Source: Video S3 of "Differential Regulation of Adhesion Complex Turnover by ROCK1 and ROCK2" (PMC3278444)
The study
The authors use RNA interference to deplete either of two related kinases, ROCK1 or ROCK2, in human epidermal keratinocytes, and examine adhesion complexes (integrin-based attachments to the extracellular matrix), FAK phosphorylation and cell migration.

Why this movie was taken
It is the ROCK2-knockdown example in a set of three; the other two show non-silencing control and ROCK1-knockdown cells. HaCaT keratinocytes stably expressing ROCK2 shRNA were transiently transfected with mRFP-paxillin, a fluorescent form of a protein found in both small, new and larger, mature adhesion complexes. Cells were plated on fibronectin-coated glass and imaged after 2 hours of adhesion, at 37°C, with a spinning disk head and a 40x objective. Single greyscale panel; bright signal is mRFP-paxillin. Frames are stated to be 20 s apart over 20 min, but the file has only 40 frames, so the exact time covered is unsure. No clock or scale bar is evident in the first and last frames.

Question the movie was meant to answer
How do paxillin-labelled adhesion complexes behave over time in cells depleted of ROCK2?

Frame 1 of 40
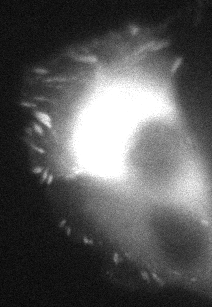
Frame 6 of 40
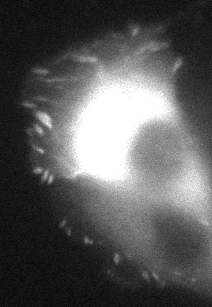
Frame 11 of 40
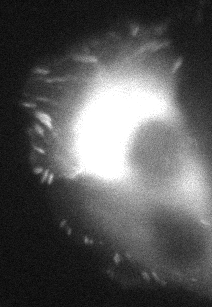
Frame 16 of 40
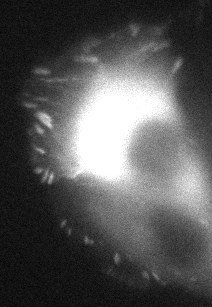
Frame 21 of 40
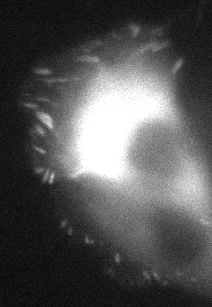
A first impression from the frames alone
Neighbouring adhesion complexes in one small region have opposite fates. Seen: the outermost complex loses paxillin steadily and ends at about a third of its starting signal. The inner member of the adjacent pair keeps nearly all its signal and grows inward to about one and a half times its length from a fixed outer end. They share the same illumination and cell edge, so bleaching or a focus change across the area should not split them this way. Known: growth from a fixed outer end fits assembly along a loaded actin bundle, and microtubule targeting or FAK/Src signalling can release single adhesions. Inference: with ROCK2 depleted, release still works but is decided complex by complex. Load may shift onto the inner complex as the outer one lets go, although order in one example does not show cause.

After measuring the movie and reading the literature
Neighbouring cell anchors: one shrinks, another grows
In one corner of one skin cell depleted of ROCK2, one anchor to the surface slowly loses its marker protein while an anchor beside it lengthens inward; similar mixed behaviour in the control cell suggests ordinary turnover of individual anchors.

The tests that would show cause (force, actin and microtubule imaging, a z-stack, ablation) cannot be run on this movie. What follows is one group of three adhesion complexes in one ROCK2-depleted cell.

The first reader was right that neighbours part company, though the sizes need correcting. The outer complex falls to 0.52 of its starting paxillin, about 0.67 once bleaching is removed; its peak falls to 0.44, not a third. The inner complex lengthens 1.4- to 1.7-fold: its outer end stays within 0.2 pixel while its inner end advances about 5 pixels. Total signal rises 1.3- to 1.4-fold raw and 1.67-fold corrected, so it gains paxillin. The middle complex elongates too, while its peak dims. The split is therefore between the outer complex and the pair. Drift is negligible, the complexes are unsaturated and widths hardly change, so bleaching or general defocus does not explain it.

The outer complex lies about 60 degrees from the axis of the pair, so they may serve differently oriented actin bundles; this is inference. I first suspected that the left edge was retracting over the outer complex. That did not survive bleach correction: no net retraction is detected. Why the outer complex fades is unknown.

Load passing to the neighbour is not supported. Inner growth is under way by frames 5-12, when the outer complex has lost at most 6%, although a shared early focus change may contribute. Short-term fluctuations of the three correlate positively. Among 19-25 peripheral complexes, neighbours differ no more than by chance at three of four thresholds; one gives p=0.028. Only 1-2 of 5-11 close pairs are opposite, so the pattern is uncommon even here. In other cells, adhesion growth rate is unchanged when tension is cut by three quarters.

Nor is it shown to be special to ROCK2 loss. In the one control movie a large plaque halves after bleach correction while new complexes appear nearby. The ROCK1 movie is too dim to judge. One cell per condition cannot compare rates.

The paper shows this cell as a still and counts adhesions appearing or vanishing, about 7% and 10% after ROCK2 knockdown. It does not describe this pair, elongation or neighbour relations. Individual fates and inward growth are already described in other cells. This is a sound but ordinary example. In this cell, complexes that neither appear nor vanish still change substantially; a count of appearances could miss that, by inference.

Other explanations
1. Load passes from the released complex to its neighbour (about 7%). The deciding test, force or ablation, cannot be run. For: opposite trends side by side; one of four segmentation thresholds in the cleaned survey shows neighbours differing more than shuffled (p=0.028, n=24). Against: the other three do not (p=0.24-0.29, n=19-25), nor did the first survey (p=0.56, n=29), and four thresholds were tried. Inner signal is already 1.13x and 1.22x at frames 5-8 and 9-12, when the outer is 1.00x and 0.94x, so loss does not clearly lead. Detrended traces correlate positively (r 0.25-0.56). Weak tests: the early gain may include a shared focus change, since the middle complex also jumps to 1.17x.
2. Focus or tilt change (about 4%). Against: near-constant widths, a moving inner end, neighbours 8-14 px apart diverging. For: positive short-term correlations suggest some shared fluctuation. A local lift over the outer complex is not excluded without a z-stack.
3. Bleaching, background or saturation artefact (about 2%). Against: complexes unsaturated, two methods agree.
4. Specific to ROCK2 loss (about 2%). Against: same kind of mix in 1 control cell. One cell per condition cannot compare rates.
5. Microtubule targeting or FAK/Src signalling selects the outer complex: a possible cause within the best explanation, untested.

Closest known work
Nearest: PMC3726642 (opened, passages). Same: adhesions elongate along an actin bundle. Differs: U2OS cells; growth rate unchanged when tension is cut by 75%, which weakens the step from growth to extra load.
PMC3136503 (opened, passages): single paxillin adhesions tracked in fibroblasts, each with its own assembly, stable and disassembly phase, birth and death zones overlapping. Same: individual fates differ. Differs: no neighbour analysis in passages read.
PMC12642665 (opened, passages; preprint): distal end anchored, proximal centripetal growth; disassembly coupled to local edge retraction. Same: growth pattern. Differs: no edge retraction detected here.
PMC11217342 (opened, passages): microtubule targeting to one adhesion causes sliding and rapid loss. Same: single-adhesion release. Differs: optogenetic and rapid.
PMC3278444 (source, read): population turnover only.
Left as new: only the example in a ROCK2-depleted keratinocyte. Searches 15 and 30 returned no paper on load transfer between neighbouring adhesions, which is a limited search.

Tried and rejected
Local edge retraction as the driver of outer loss: proposed from a check, withdrawn after bleach correction. Peak-based survey counted one growing complex twice and picked up cytoplasmic noise. First segmented survey included spots over nucleus and cytoplasm; the cleaned survey merges the pair into one object (1.40x) beside the outer complex (0.57x). Half-maximum length of the outer complex failed when it merged with its neighbour. Lower-edge tracking was confounded by the lower cell. Physical speeds not given: no scale, uncertain interval.

